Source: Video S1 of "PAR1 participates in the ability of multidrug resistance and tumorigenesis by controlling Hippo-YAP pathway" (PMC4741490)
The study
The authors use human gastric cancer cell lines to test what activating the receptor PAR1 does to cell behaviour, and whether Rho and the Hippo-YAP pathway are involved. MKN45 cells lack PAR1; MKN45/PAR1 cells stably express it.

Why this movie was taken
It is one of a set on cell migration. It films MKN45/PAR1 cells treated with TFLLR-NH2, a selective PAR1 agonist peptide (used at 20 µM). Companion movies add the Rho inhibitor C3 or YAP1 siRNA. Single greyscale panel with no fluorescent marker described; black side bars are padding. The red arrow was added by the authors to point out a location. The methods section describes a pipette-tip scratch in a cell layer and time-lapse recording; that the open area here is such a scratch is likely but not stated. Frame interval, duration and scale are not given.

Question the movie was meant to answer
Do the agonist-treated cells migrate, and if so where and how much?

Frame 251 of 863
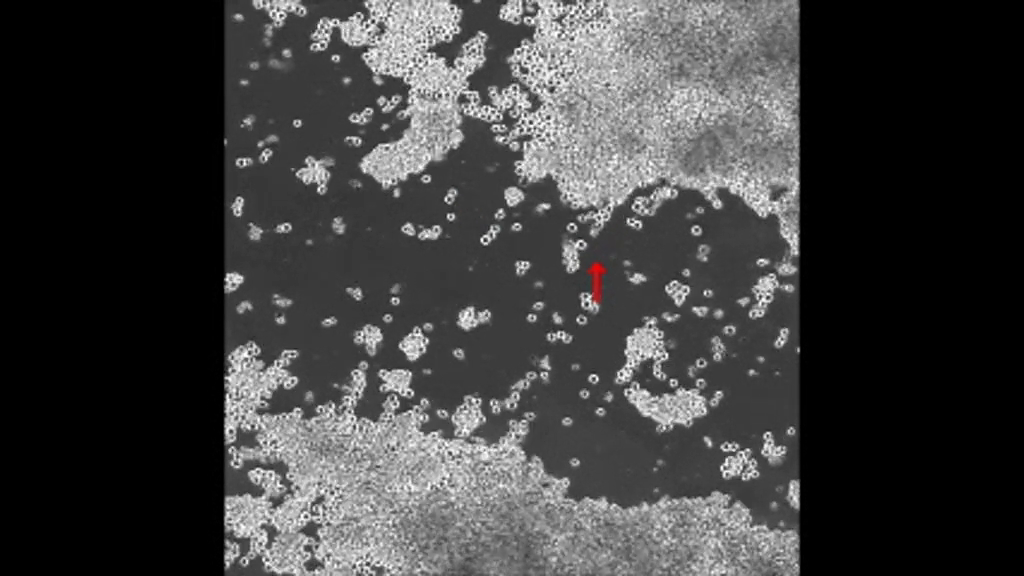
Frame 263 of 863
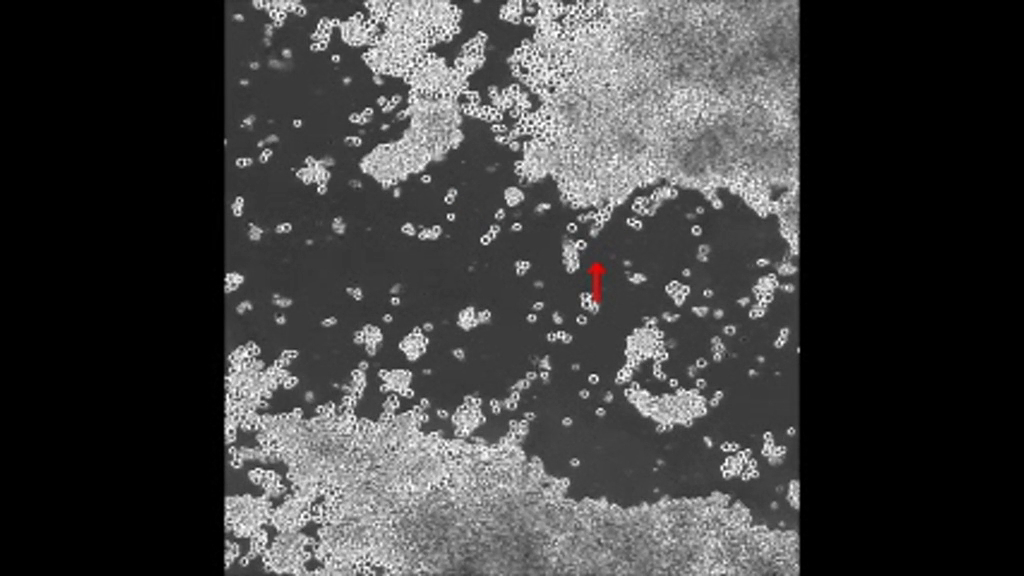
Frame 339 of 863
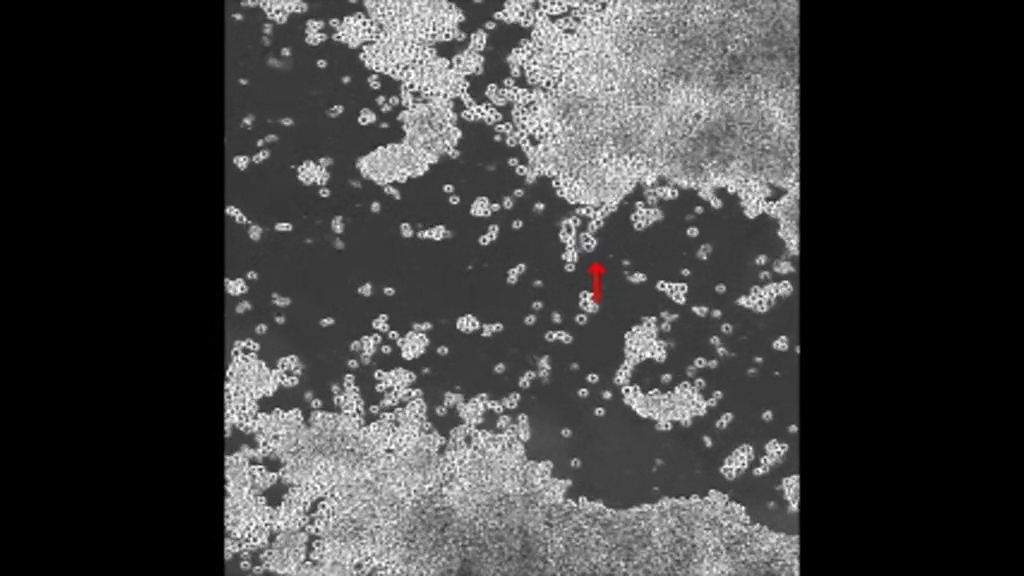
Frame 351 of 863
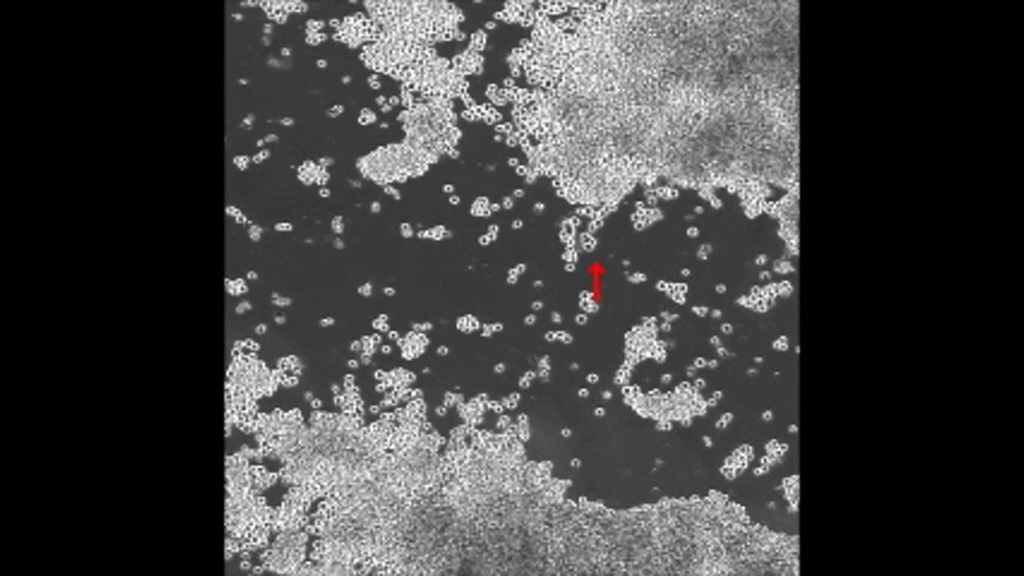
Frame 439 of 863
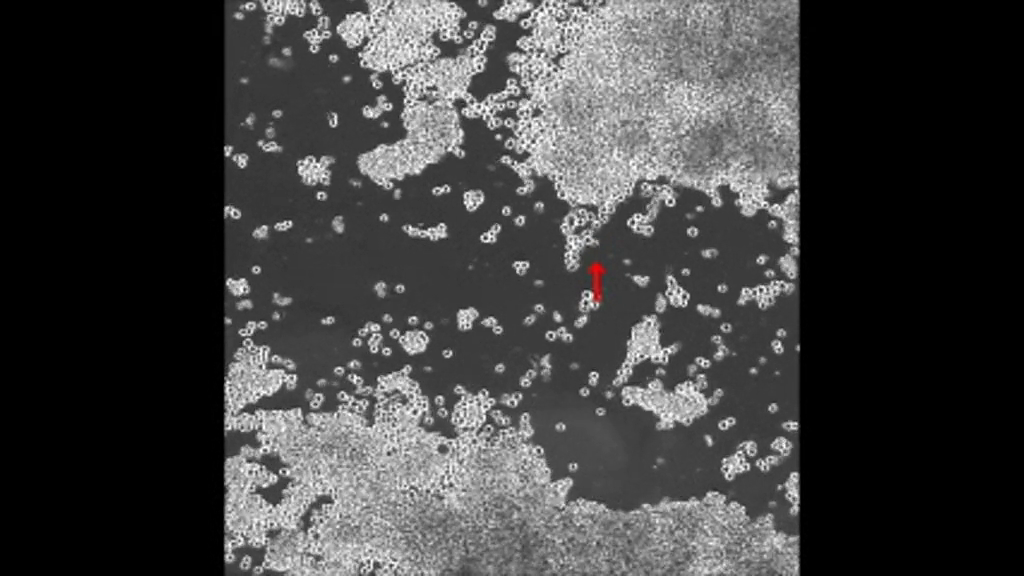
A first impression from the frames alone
Shed ball reverses and returns along a slow, persistent path over several cell diameters. Seen: the ball leaves the corner between 246 and 251, moves away until about 418-439, then moves back almost steadily through 762. It stays rounded, while the pair and small groups beside it hardly shift. It has no resolved contact with the mass for most of the return, and the hanging file meets it only near 738. The persistence is unlike the jitter of other gap cells. Inference: possible causes are self-propulsion with a polarity switch, attraction to the parent tissue by a secreted cue, pull through thin protrusions not resolved here, or weak flow acting on a poorly attached ball.

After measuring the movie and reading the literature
A small cell ball leaves and turns back
In one movie, one cluster of roughly five to seven cancer cells breaks off a larger cell mass, moves about five cell widths away, turns and moves about three cell widths back until it joins a string of cells in the gap; what makes it turn was not tested.

What cannot be tested comes first. There is one ball, in one agonist-treated movie, with no untreated control, no replicate, no membrane label and no frame interval. The cause of its turn is therefore inference.

What is seen: the movie holds 69 exposures, each shown for 12-14 frames. A lobe at the left-hand corner of the upper mass thins and separates as a ball of roughly five to seven cells. It moves about five cell widths down and left, turns at frames 451-475, and moves back about three cell widths until it touches a string of cells at 713-737 and stops.

The return is persistent: 19 of 20 steps go forward, and the direction of the first half predicts the second. Its out-and-back excursion is about twice that of any other clump (1 of 44 tracks here; 0 of 44 and 0 of 38 in the C3 and YAP1-knockdown movies). Its displacement also leads all clumps (25 px against 16 for the next here and 19 elsewhere). Against uniqueness, one single cell here and one in the YAP1 movie travel farther, at 29 and 30 px, and straight clump tracks occur in all three movies. Drift is a pixel or two, and near neighbours move 0-8 px, so stage movement is not the cause; flow acting on a loosely attached ball is disfavoured, not excluded.

Two parts of the first account change. The ball is not seen to regain the mass: a gap of one to two cell widths remains. And it is not a constant round body: cells leave it, one joins just before the turn, and it becomes wedge-shaped afterwards.

I favour self-propelled crawling with one polarity reset (about 55%). A pale smooth face lies on the leading side in 10 of 13 early-return exposures and about 11 of 15 exit exposures, but in only 2 of 8 late ones; this was looked for after the fact, is not significant, and the outline shows no front-back difference. Guidance by a cue gains no support: other long movers go toward and away from masses about equally. Tethers could explain the last half cell width, less easily the turn. Selection of an extreme remains possible.

The paper does not mention it in the text read, Figs 2 and 6, or the supplement. The nearest result opened is cluster migration and coalescence in 3D for other lines (PMC10483614); new is only this one reversal by a shed cluster on a flat surface. A real event, ordinary in kind.

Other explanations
1. Attraction by a secreted cue (about 13%). For: turn and bearing toward nearest tissue. Against: among long movers, clumps go 2 toward, 2 away in this movie (the ball is one of the 2 toward), singles 3 and 3; three movies pooled 7/4 clumps and 12/14 singles. Small numbers, no bias shown.
2. Thin tethers (about 12%). For: the hanging file lies ahead, and the last approach from about 663 is within half a cell; compression hides fibres. Against: turn and first 15 px happen with a gap up to two cell widths and the file does not visibly move toward the ball.
3. Selected extreme of a persistent random walk, without any event of note (about 10%). For: one ball, chosen by eye, the maximum of 126 clump tracks; singles reach 29-30 px. Against: reversal distance about twice the next.
4. Flow or stage shift (about 5%). Against: registration and neighbours. Stuck neighbours do not fully report flow on a loosely attached ball; needs a flow control.
5. Cells joining or leaving shift the centroid (about 5% as main cause). A cell joins just before the turn, which could also have triggered it; but the whole outline moves.

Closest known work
Nearest: PMC10483614 (opened, passages): clusters of several cancer lines in 3D gel migrate directionally toward each other by protrusions, with a hypothesised soluble cue. Same: a small cohesive cluster moves persistently and joins other cells. Differs: 3D, days to weeks, many replicates. Left as new: one exit-then-reversal of a shed MKN45/PAR1 cluster on a flat surface. 
PMC4607978 (opened, passages): PC3 clusters aggregate in 3D by chemotaxis. 
PMC4854412 (opened, passages): MKN45 alone on plastic move little over 48 h; single cells, no PAR1 agonist. 
PMC3522013 (opened, passages): untreated MKN45 crawl with protrusions in Matrigel, vincristine gives amoeboid movement; single cells. 
PMC9943890 and PMC5338862: search openings only.

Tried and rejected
Gaussian-peak tracker: lagged the ball by up to about 10 px in the exit phase; replaced by component centroids. Distance to mass as sole measure of return: rejected, edge jumps as files link and unlink, and in some exposures the nearest mass is another clump. Front/back extent: no difference; texture: not significant, reverses late. Drift and local flow: not supported. Homing rule for long movers: not found. Persistence as unique: rejected, some singles go farther. Treatment comparison not claimed: one movie per condition. Automated tracks other than the ball not hand-checked.

